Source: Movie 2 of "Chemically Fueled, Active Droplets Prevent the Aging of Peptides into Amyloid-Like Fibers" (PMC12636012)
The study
The authors use a short synthetic peptide, Ac-(FY(OMe)RCG)2D-OH, in a cell-free buffer. A carbodiimide fuel (EDC) converts its C-terminal aspartate into a short-lived anhydride, changing the net charge from -2 to 0, and the activated peptide gathers into coacervate droplets. They study how this fuelled state relates to the peptide's slow assembly into amyloid-like fibers.

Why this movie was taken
It is a fluorescence recovery after photobleaching (FRAP) test of freshly formed droplets. Conditions: 5.0 mM peptide, 200 mM MES, pH 5.3, 25 mM EDC, with 200 nM NBD-labelled peptide as the dye. Single-panel confocal movie; the signal reports labelled peptide, and the colours appear to be a false-colour intensity scale (not stated). The printed clock runs from -6.0 to 128.7, probably seconds, with zero presumably at the bleach. 450 frames, about 0.3 s apart if so. Scale bar 2 µm. The size and position of the bleached area are not stated.

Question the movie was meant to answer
How does the fluorescence in and around the bleached area change over time, and what does this say about how mobile the peptide is within the droplet?

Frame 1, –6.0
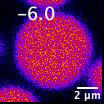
The peptide has condensed into dense liquid-like droplets, held together only as long as fuel is available. EDC closes the C-terminal aspartate into an anhydride, taking the charge there from -2 to 0. Losing those charges probably makes the peptide less soluble, so that contacts among the aromatic side chains and arginines can hold the molecules together. Water hydrolyses the anhydride back, so each droplet is a population of molecules being continually activated and deactivated. The same peptide can also slowly assemble into amyloid-like fibers, which would be expected to restrict its movement.

FRAP asks how freely the peptide moves before much of that has happened. Bleaching destroys the NBD dye without removing peptide, so the signal returns only if intact labelled molecules move in from elsewhere in the droplet or from the surrounding solution. The label marks about one peptide in 25,000 and stands in for the rest.

Here, before the bleach, a round droplet about 7 µm across holds labelled peptide at far higher concentration than the dark solution around it, with parts of other droplets nearby. Its round outline fits a surface-tension-shaped liquid, and the label fills it evenly, without visible fibers or a core; the speckle is probably detector noise. Roundness alone does not prove fluidity, which is what the bleach will test.

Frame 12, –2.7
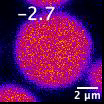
The droplet holds steady over these 3.3 clock units in size and round outline, and the labelled peptide inside dims by only about 1%. Activation and hydrolysis are presumably continuing, but any net gain or loss of peptide is too small to see over so short a time. The bright speckles rearrange from one frame to the next without any pattern persisting, which supports reading them as detector noise rather than fixed clusters or fibers. Neighbouring droplets stay close but do not fuse with it, although the edge of one creeps about 0.1 µm closer.

This near-steadiness gives the bleach a baseline. A loss of roughly 0.3% per clock unit, probably dye destroyed by routine scanning, is far too slow to be mistaken for the bleach, but at that rate it would matter over minutes. The baseline says nothing yet about mobility, because labelled peptides trading places in an evenly filled droplet would look the same as peptides standing still.

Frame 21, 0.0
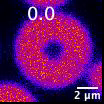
The droplet now carries a sharp internal difference in intact dye: between –0.3 and 0.0 the bleach destroyed about four-fifths of the NBD fluorescence in a spot nearly 2 µm across at its centre. The remaining fifth, read from the false-colour scale, is still well above the surrounding solution; it is probably surviving dye plus light from peptide just outside the focal plane. The droplet's outline and size are unchanged, so this is lost dye rather than a vacuole or lost peptide. Neighbouring droplets keep their signal, and one of them has slid slightly closer without touching.

With over 2 µm of droplet between the spot and the interface, refilling should come first from labelled peptide inside the droplet, with little early help from the solution. The bright surround is a large reservoir.

A free small peptide in water would cross a micrometre in milliseconds, so the spot's survival shows that the dense phase slows peptide movement, probably through crowding and transient sticky contacts. The spot's edge is about as soft as the droplet's own interface, so optical blur could explain the softness without early exchange. Slow liquid and immobile network remain indistinguishable until recovery is followed.

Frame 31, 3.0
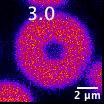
Labelled peptide is refilling the bleached spot very slowly. After 3 clock units the spot has the same width and border, and its centre has gained only about 2% of the pre-bleach signal, a difference lost in the noise of any single frame. The persistent border suggests that its soft edge at 0.0 came mainly from the laser profile and optical blur, because rapid exchange should have kept widening it.

If the clock is in seconds, half-recovery of a spot this size taking longer than 3 s puts diffusion below roughly 0.06 µm²/s, thousands of times slower than expected for a free small peptide in water. Aromatic and arginine contacts probably hold each molecule back repeatedly, even in this young droplet. One neighbour's edge moves about 0.2 µm closer over the same time, yet the spot is neither displaced nor stretched, so no internal flow is visibly stirring the droplet.

Slow is not the same as immobile: a viscous liquid and an arrested network could still look alike this early.

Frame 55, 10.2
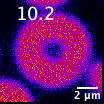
Intact labelled peptide is creeping into the bleached spot, while bleached peptide leaks outward in exchange. The centre has risen from about 19% to 23% of its pre-bleach signal, and the darkest core has narrowed slightly, from about 1.5 to 1.3 µm. Just outside the spot, the ring of bright peptide has dimmed more than the peptide farther away. The change is gradual, with centre and inner rim gaining together.

Inward gain paired with outward loss fits diffusion through the dense phase. Dye recovering in place, or peptide exchanging rapidly with the solution and rebinding, should brighten the spot without dimming its surroundings. It also weakens the idea of a fully arrested network: at least some peptides move, though the fraction is unknown.

If the clock is in seconds, the spreading of the spot so far fits diffusion of only about 0.002 to 0.003 µm²/s, far tighter than the earlier limit. The droplet keeps its round shape and the spot stays central, so individual molecules, rather than bulk flow, are probably carrying the label inward. One neighbour's edge has also slid a little closer and slowed, still without touching.

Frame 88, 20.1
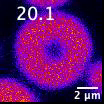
Labelled peptide continues to refill the whole bleached spot, including its middle. The centre has climbed steadily to about 26% of its pre-bleach signal, or 30% of the surround, and the darkest core has shrunk. The overall depression is still about 1.8 µm wide. The filling is gradual, with no sudden step.

The centre gains from early on because the bleach left a soft-edged dip rather than a perfect step. Intact molecules random-walk inward and bleached ones outward, and the peptide just outside the spot goes on losing signal. This weakens a fully arrested network further, although some of the peptide could still be immobile.

The surround has itself lost about a tenth of its pre-bleach signal, probably mostly to scanning, so the spot must be judged against it. If the clock is in seconds, the spreading fits diffusion near 0.002 µm²/s, with the bleach geometry uncertain. Frequent rebinding between neighbouring peptides probably sets this pace; hydrolysis of individual anhydrides might briefly loosen contacts, but the movie cannot test that. The droplet stays round and unmixed with its neighbours, so exchange remains molecular and internal.

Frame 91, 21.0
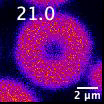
Labelled peptide does not measurably refill the spot further over this 0.9 clock unit. The depression keeps its width of nearly 2 µm and its soft border, and its centre varies in darkness from frame to frame without a consistent trend. A single frame is therefore not a precise level on the slow upward trend since the bleach.

This is what slow diffusion predicts and does not mean that recovery has stopped. If the clock is in seconds and diffusion is near 0.002 µm²/s, a peptide would wander only about 0.1 µm in the imaging plane over this time, a small fraction of the spot's width. Individual molecules are probably still exchanging places, held back by repeated short-lived contacts, but a longer interval is needed to tell them apart from any immobile fraction.

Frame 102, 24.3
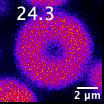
Labelled peptide gains very little ground in the bleached spot over these 3.3 clock units: the centre rises from about 30% to 32% of the surround, part of which is the surround dimming. The depression stays central, soft-bordered and nearly 2 µm wide, and single frames scatter more than the gain.

That is compatible with continuing diffusion. If the clock is in seconds and diffusion is near 0.002 µm²/s, only about a 1% gain of the pre-bleach signal is expected at the centre in this time. So short an interval neither reveals an immobile fraction nor excludes one.

The droplet and its close neighbours stay separate. By the last frames, a faint patch of label appears in the solution farther off, possibly a small droplet drifting into the focal plane; later frames must show whether it persists.

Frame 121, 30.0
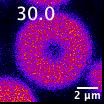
Labelled peptide keeps refilling the bleached spot at the same slow pace. The centre reaches about 34% of the surround, although single frames still look paler or darker, and the depression is just under 2 µm wide. Supply is not the limit: the spot covers under a tenth of the droplet's cross-section, so plenty of intact label lies next to it. What limits recovery is how fast peptides move through the dense phase.

The surround has by now lost about 15% of its pre-bleach signal. Far more dye has gone than the spot alone could dilute, so scanning or a focus change is probably responsible. If the clock is in seconds, the spreading still fits diffusion near 0.002 µm²/s. That assumes all the peptide is mobile; a faster mobile pool mixed with peptide held in long-lived contacts could leave the centre similarly dark.

The faint patch in the solution persisted until about 27 and then largely faded, which fits a small droplet drifting through the focal plane. The bleached droplet stays round and separate.

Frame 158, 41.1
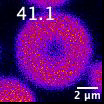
Labelled peptide is still trickling into the bleached spot, and over these 11 clock units the gain is visible: the centre rises from about 34% to 38% of the surround. The nearly black patches at the centre give way to a more uniform, moderately dark core, and the border fades more gradually into the surround. A depression that becomes shallower and softer while staying central fits intact and bleached peptides swapping places by diffusion.

If the clock is in seconds, diffusion still fits near 0.002 µm²/s, the same as earlier, so the peptide is not measurably stiffening. A long-lived bound fraction remains possible.

In related carbodiimide-fuelled peptides, anhydrides have half-lives of about 40 to 70 s [PMC13485242], so some peptides here have probably been deactivated and reactivated since the bleach. Such turnover, if it occurs, has not quickly freed peptide to refill the spot; contacts with neighbours or prompt reactivation might hold it there. The surround goes on dimming slowly, and the droplet stays round and unfused.

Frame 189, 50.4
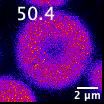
Labelled peptide makes a small further gain in the bleached spot over these 9 clock units, from about 38% to 42% of the surround, of which roughly half is the surround's own dimming. Single frames hide it, because the core looks deeper in some and patchier in others. The soft-edged depression stays central and is now close to 2 µm wide.

If the clock is in seconds, diffusion remains near 0.002 µm²/s. For a molecule about 1 nm in radius, that corresponds to an effective viscosity of order 100 pascal-seconds, thicker than typical honey, although sticky binding rather than true viscosity may set the pace. The value is low but not exceptional: in the dense core of a related fuelled droplet, a peptide diffused at about 0.007 µm²/s [PMC9828839]. A long-lived bound fraction remains possible.

The droplet stays round, and no visible fibers distort it, but fibers too small to resolve cannot be excluded.

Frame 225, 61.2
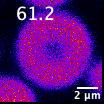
Labelled peptide still trickles into the bleached spot, whose centre rises over these 11 clock units from about 42% to 45% of the surround. The hollow widens slightly, to about 2.1 µm at half depth, as expected if bleached peptide is spreading outward. The depth still varies between single frames. The bright peptide around it continues a slow dimming that began before the bleach, and its neighbours have dimmed too; scanning is probably bleaching dye everywhere, which hides part of the recovery.

If the clock is in seconds and diffusion is near 0.002 µm²/s, a peptide would wander about 0.7 µm in the imaging plane per minute, well short of the droplet's 3.5 µm radius. If anhydrides last about a minute or less, peptide deep inside would probably have to be reactivated there, by EDC diffusing in, rather than replaced from the surface. A long-lived bound fraction remains possible.

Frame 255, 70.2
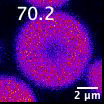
Labelled peptide keeps trickling into the bleached spot: the centre rises over these 9 clock units from about 45% to 48% of the surround. This is a real gain of intact dye, because the surround holds level over the same time. The darkest patches at the centre are less obvious by 70.2, and the border remains soft.

The pause in the surround's dimming is brief against a loss of nearly a quarter since the start. Scanning at a constant rate should not pause, so a small focus shift may have offset the loss for a while.

Diffusive refilling should itself slow with time, because exchange flattens the label gradient that drives net inflow. Slow progress now therefore does not require that the peptide is stiffening into fibers, though a long-lived bound fraction would also leave the centre dark.

The droplet stays round. A thin gap of dilute solution appears to separate it from its neighbours, so their failure to fuse says little about fluidity: the dense phases may simply not be touching.

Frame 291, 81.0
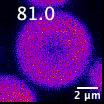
Labelled peptide in the bleached spot stops gaining in absolute signal over these 11 clock units, while the peptide around it dims by about 6%. The centre therefore rises relative to the surround, from about 48% to 51%, and the hollow widens to about 2.3 µm at half depth. The depression survives in every frame, with a soft border and varying depth.

The neighbouring droplets dim too, so dye loss from scanning, or a small focus drift, is probably at work. If scanning bleaches the centre at the same rate, a level centre means that intact peptide is still arriving fast enough to replace what is lost there. The widening supports that, because dimming alone would make the hollow fainter without spreading it.

The laser probably also bleached peptide above and below the imaging plane, so refilling would come mainly from the sides. The droplet keeps its size and round outline, so activation still roughly balances hydrolysis, or any net loss of peptide is too slow to see.

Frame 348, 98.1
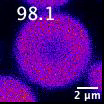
Labelled peptide is still diffusing across the border of the bleached spot, although 17 clock units leave the centre at nearly the same absolute signal. The surround dims by about 7% more, so the centre rises from about 51% to 56% of it. The hollow has widened to about 2.4 µm at half depth, from 1.8 µm just after the bleach, and blends into the surround. If the clock is in seconds, this spreading still fits diffusion near 0.002 µm²/s.

The widening is informative. A large immobile pool would keep the dip at its original width, and uniform scanning loss would only make it fainter, whereas slow exchange of most of the peptide smears it outward, as seen here. This favours a very viscous or sticky liquid, but a modest bound fraction could still be present.

The neighbouring droplets dim as well. Intermediate signal fills the narrow gap to one neighbour, but optical blur from two facing edges could account for it, so contact is not shown.

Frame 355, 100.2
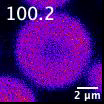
Labelled peptide does not measurably refill the bleached spot over these 2.1 clock units. The shallow central depression is present throughout, and its depth and apparent edge vary from frame to frame without a trend. If the clock is in seconds and diffusion is near 0.002 µm²/s, a peptide would typically wander only about 0.13 µm in the imaging plane in this time, so a visible gain is not expected.

The hollow is still wider than just after the bleach, which keeps the evidence on the side of slow exchange of most of the peptide. A smaller pool of long-bound peptide remains possible.

The signal between the droplet and its nearest neighbour stays intermediate and does not widen into a neck, so there is still no sign of fusion.

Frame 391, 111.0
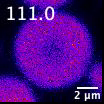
Labelled peptide brings no absolute gain to the centre of the bleached spot over these 11 clock units, but the surround dims by nearly a tenth, so the centre reaches about 60% of it. That is roughly half-recovery measured against the surround. The hollow broadens a little more, to about 2.5 µm at half depth, which fits bleached peptide spreading outward. Two neighbours dim even faster than the droplet and another more slowly; uneven loss of this kind suggests that focus drift adds to scanning loss here.

If the clock is in seconds, half-recovery near 110 s gives diffusion of about 0.002 µm²/s, in agreement with the spreading of the hollow. A peptide would have wandered roughly 0.9 µm in the plane since the bleach, about the spot's radius. Mixing across the whole droplet would then take tens of minutes, so internal differences could probably persist through many activation cycles if anhydrides are short-lived. A modest long-bound fraction remains possible. The droplet keeps its size and round outline, without visible fibers or fusion.

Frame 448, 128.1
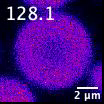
Labelled peptide has still not evened out across the droplet about 128 clock units after the bleach. Over these last 17 units the centre keeps the same absolute signal while the surround dims by a few percent, leaving the centre at nearly 64% of it. The hollow now spans about 2.7 µm at half depth and merges broadly into the surround, as expected if intact peptides diffuse in, bleached ones spread out and scanning costs dye everywhere.

Across the movie, a dark, narrow spot has become a faint, broad hollow, so most of the peptide is probably mobile, but very slowly. If the clock is in seconds, diffusion near 0.002 µm²/s describes the spreading from the first tens of seconds to the end, without a detectable slowdown. Adding a large immobile pool describes it less well, though a pool below roughly a fifth cannot be excluded.

The droplet stays round, similar in size and unfused, without visible fibers. Sticky contacts probably suffice to slow the peptide, though unresolved early assemblies could contribute.

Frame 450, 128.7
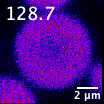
Labelled peptide does not measurably move over these last 0.6 clock units. The shallow central depression is present in all three frames, and only its speckle changes. If the clock is in seconds and diffusion is near 0.002 µm²/s, a peptide would wander about 0.07 µm in the plane, below what confocal imaging resolves.

The movie therefore ends with recovery partial and unfinished. The refilling and spreading of the spot show that peptide in this fresh droplet can exchange places, while the remaining depression shows that exchange across about a micrometre takes minutes. Repeated aromatic and arginine contacts probably set that pace. A very viscous or sticky liquid with most of its peptide mobile fits best; a small long-bound fraction remains possible, and a longer recording with less scanning loss could measure it. The droplet remains round, without visible fibers, but smaller assemblies cannot be excluded.

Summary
The droplet is a dense, fuel-dependent peptide phase: EDC turns the C-terminal aspartate into an anhydride, hydrolysis reverses this, and activated peptides gather, probably through aromatic and arginine contacts. From –6.0 to –0.3 it held labelled peptide evenly, dimming slightly. By 0.0 the bleach had destroyed about four-fifths of the dye in a central spot about 1.8 µm across. Intact peptide then entered slowly and steadily: relative to the surround, the centre rose from 20% to 30% by 20.1, 42% by 50.4, 56% by 98.1 and nearly 64% at the end. The hollow widened meanwhile to about 2.7 µm at half depth. In absolute signal the centre roughly doubled by about 70 and then stayed level, while the surround lost about 40% over the whole movie. The droplet stayed round, about 7 µm across, unfused and without visible fibers.

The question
Peptide in a fresh droplet is mobile but very slow. The bleached spot becomes shallower and wider at once, as diffusion predicts and as in-place recovery or uniform dimming does not. If the clock is in seconds, diffusion near 0.002 µm²/s fits the spreading throughout, and half-recovery against the surround takes about 110 s. Mobility does not measurably fall during these two minutes. A large immobile fraction fits poorly; one below roughly a fifth cannot be excluded. The false-colour scale was read as linear, the bleach depth is unknown and dye loss was assumed uniform, so the value is approximate. Chemical turnover is not observed.

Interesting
First, unbleached neighbours lose about a third of their signal or more. The loss begins before the bleach, which points to scanning, but it pauses near 62–70, steepens near 100–111 and differs between droplets, so focus drift probably contributes; label leaving as fuel declines is also possible. Compare droplets imaged only at the start and end with scanned ones, at several laser doses.

Second, one neighbour's edge advances by about 0.4 to 0.8 µm between –6.0 and 10, fastest around the bleach, then nearly stops without fusion. It starts before the bleach, so the bleach alone did not cause it; drift, growth or refocusing could. Wide-field three-dimensional imaging would separate these, and pushing droplets together with optical tweezers would test whether their surfaces resist fusion.

Third, the hollow's broadening shows bleached peptide spreading outward, which argues against a mostly fixed network. Varying the spot size would test it: diffusion predicts slower recovery in larger spots, whereas recovery limited by unbinding should depend little on spot size. In the companion movie of 3-day-old droplets, a whole small droplet is bleached and shows no clear recovery in about 60 clock units; because that bleach leaves no internal reservoir, equal spots in equally large droplets are needed to compare ages.

